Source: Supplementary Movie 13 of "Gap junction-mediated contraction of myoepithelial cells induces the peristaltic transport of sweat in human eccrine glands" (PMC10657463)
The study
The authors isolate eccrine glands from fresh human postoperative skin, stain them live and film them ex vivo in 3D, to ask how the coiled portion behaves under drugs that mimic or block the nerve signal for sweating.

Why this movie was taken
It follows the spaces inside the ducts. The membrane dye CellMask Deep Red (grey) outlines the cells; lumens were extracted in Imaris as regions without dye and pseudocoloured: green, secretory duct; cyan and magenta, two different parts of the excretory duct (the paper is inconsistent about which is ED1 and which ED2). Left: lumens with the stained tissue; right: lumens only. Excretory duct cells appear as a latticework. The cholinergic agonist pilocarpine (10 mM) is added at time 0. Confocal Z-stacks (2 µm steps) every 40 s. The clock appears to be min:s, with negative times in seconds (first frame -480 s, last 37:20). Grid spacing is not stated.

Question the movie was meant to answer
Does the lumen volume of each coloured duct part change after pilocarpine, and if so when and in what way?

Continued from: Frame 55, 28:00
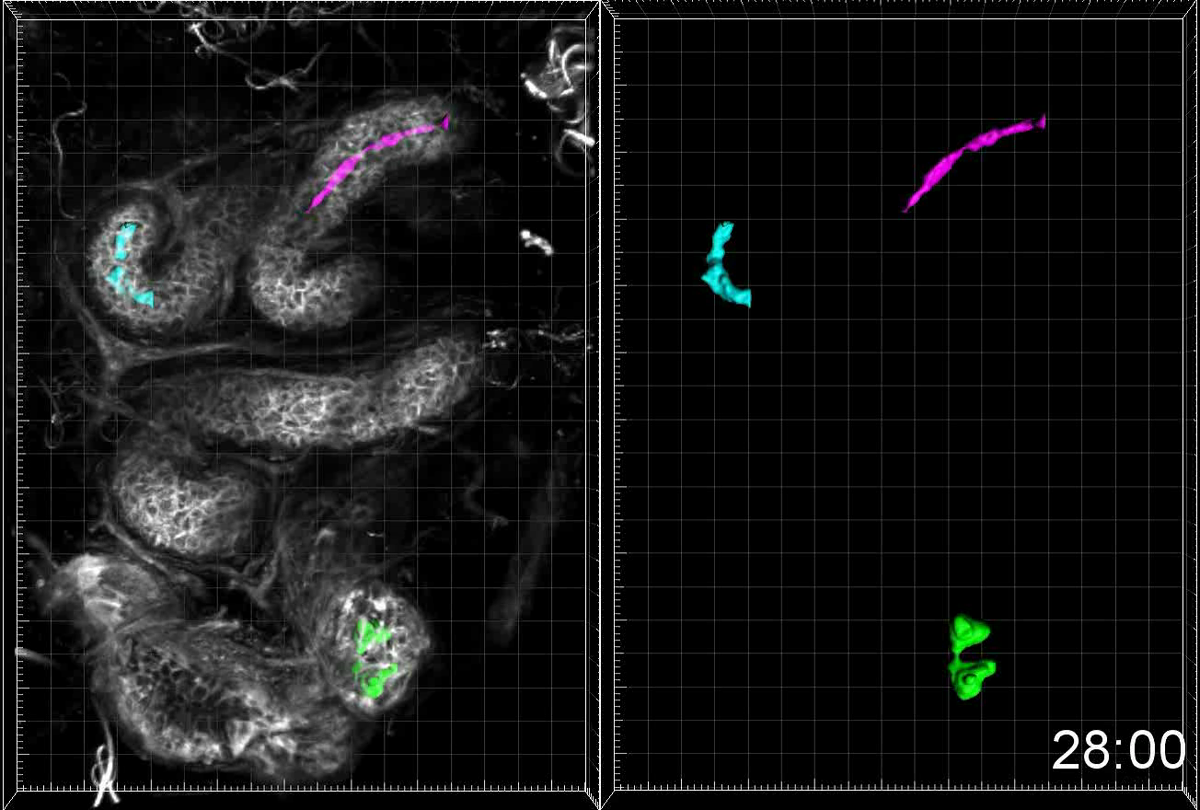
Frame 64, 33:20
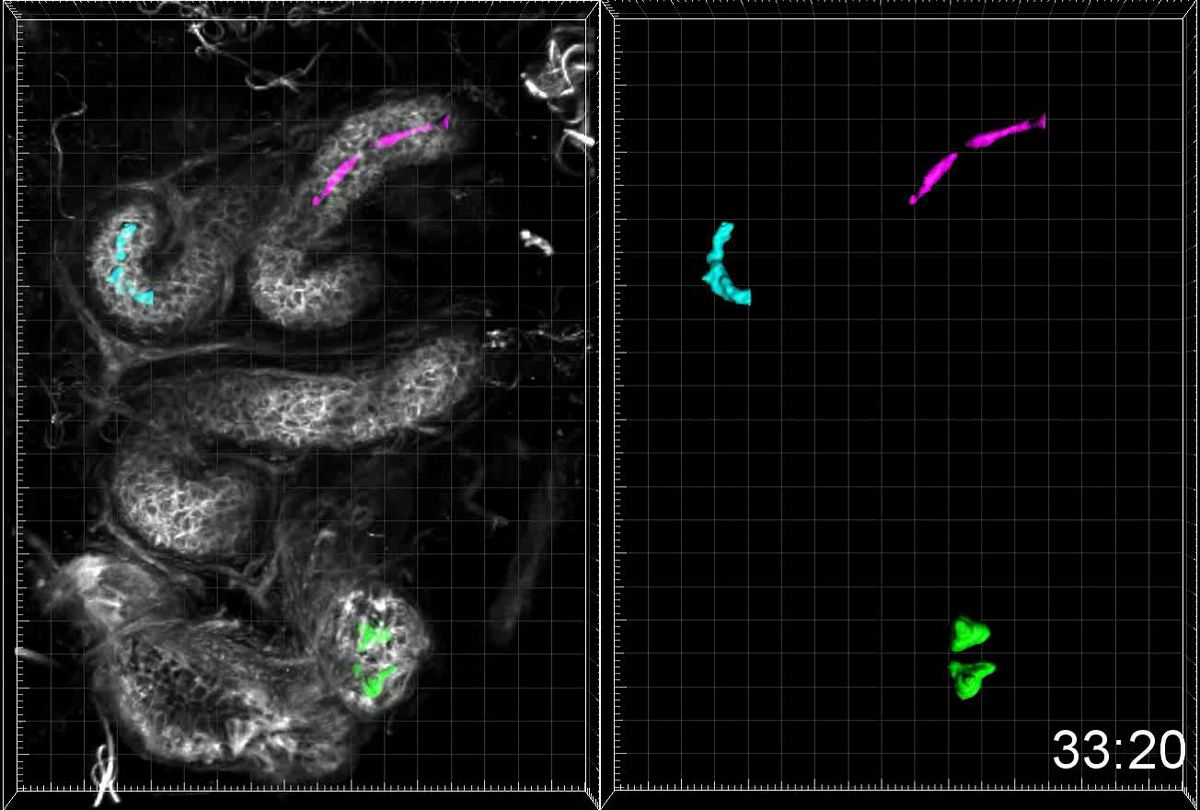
The excretory part that opened second is now starting to close again, from its narrowest point. The waist noted earlier thins further, and by 32:00 the lumen has split there into two stretches that remain apart at 33:20; the end nearer the duct's bend also shortens slightly. Its projected area falls by about 15% from 28:00. The inner cells have probably come back into contact where least fluid held them apart, as falling inflow, continued absorption or drainage lowers the pressure. A slit below the detection limit may still connect the stretches, so the split does not prove that flow has stopped.

The curled segment stays continuous and barely changes, so the two parts differ in closing as they did in opening. It may retain more fluid or have a wall that yields more easily.

In the secretory duct, the bridge beside the cleft closes by 30:40 and stays closed, and the lumen resumes shrinking, losing about 14% to end near 40% below rest. The bridge alone is weak evidence, having opened and closed repeatedly, but the fall in area fits secretion lagging behind outflow. The tubule's outer wall is only about 1% inside its resting size, so a strong squeeze is not seen.

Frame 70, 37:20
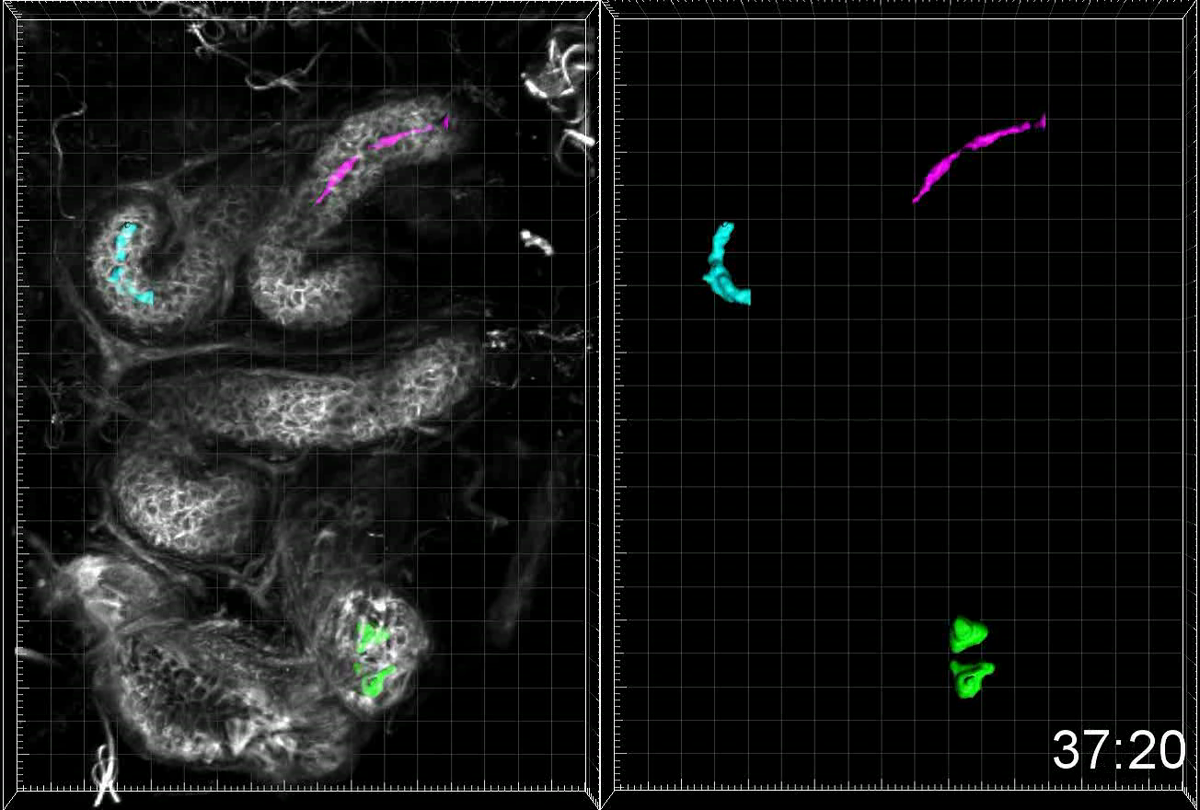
The excretory part that opened second keeps emptying gradually as the movie ends. Both of its stretches slim between 33:20 and 37:20, together losing about 12% of their area, but their tips nearly meet again at the split, so a thin slit probably still connects them. Its inner cells are therefore settling together along the whole length, not sealing at one point, as expected if absorption and drainage slightly outpace inflow. Its duct has shrunk back close to its width before opening.

The curled segment stays open and nearly unchanged, far above its pre-drug specks, and its duct stays slightly widened. The secretory pockets remain separate and slim only slightly further.

Over the whole movie, pilocarpine is followed in the secretory lumen by a dip at 4:00, swelling to about 23% above rest at 9:20, then a decline to about 44% below rest. The excretory ducts open after a delay, at about 11 and 16 minutes, with partial reversal in both, greater in the second. Secretion that first fills the coil and then passes onward would explain this order, since lumen size reports only the balance of inflow and outflow. Reduced absorption remains possible, and without an untreated gland here, the drug's role rests on timing.

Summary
In known physiology, cholinergic stimulation makes the secretory coil move salt and water into its lumen, while the excretory duct carries the fluid onward and reclaims salt. Lumen size reports the balance of inflow, absorption, drainage and wall deformation, not secretion itself.

Before pilocarpine, the secretory lumen was open and steady within about 4%, and the excretory ducts were nearly closed. From 1:20 secretory tubules drew together, and by 4:00 the lumen was about 22% smaller, probably through myoepithelial shortening. It then refilled, reaching about 23% above rest at 9:20 while the tubule's wall was stretched. The curled excretory segment opened by 10:40; the other part, first detectable at 8:00, opened along its analysed length by 16:00. Fluid from the secretory coil probably parted touching inner cells. The secretory lumen then shrank to about 44% below rest. Both excretory lumens also slimmed after their peaks, and the second split by 32:00, though its ends nearly met again at 37:20.

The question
Yes, as projected area seen from one side. The secretory lumen dips (4:00), swells beyond rest (9:20), is back at rest by 14:40 and declines to about 44% below rest (37:20), far outside its pre-drug variation. The curled segment goes from specks (-480 s, 9:20) to a continuous channel (10:40), peaks at 14:40, loses about 20% by 17:20 and ends about 35% below its peak, still open. The other goes from undetectable, through short slivers (9:20, 14:40), to a continuous lumen at 16:00, then loses about half its area by 37:20. No calibrated volumes are given, narrow slits escape detection, dye build-up could exaggerate the late losses, and one gland without an untreated control cannot prove that the drug caused the changes.

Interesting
First, the excretory ducts open within one 80-second step but empty slowly. Inner cells may adhere until pressure passes a threshold, as in models of collapsed airways, which need a yield pressure to reopen [PMC4614491]. I am moderately unsure, because the detection limit exaggerates abruptness. Perfusing isolated ducts through pressure ramps, with a lumen-filling dye, would test it.

Second, each excretory duct widens by about 5% as its lumen opens, and the second narrows again as it empties. The wall seems to stretch and recoil elastically, which could make much of the room for the lumen without cells losing volume. The widening is small but above the pre-drug variation; the mechanism is a guess. Segmenting single cells in 3D, with and without ion-transport blockers, would test it.

Third, secretory tubules move toward each other within 80 seconds of the drug, without narrowing, minutes before the lumen swells. Myoepithelial cells run lengthwise along these tubules [PMC5479532], so they may shorten the tube instead of squeezing it round. The motion is clear, the cause inferred. Imaging myoepithelial calcium and lumen together, with atropine or a myosin inhibitor, would test it.

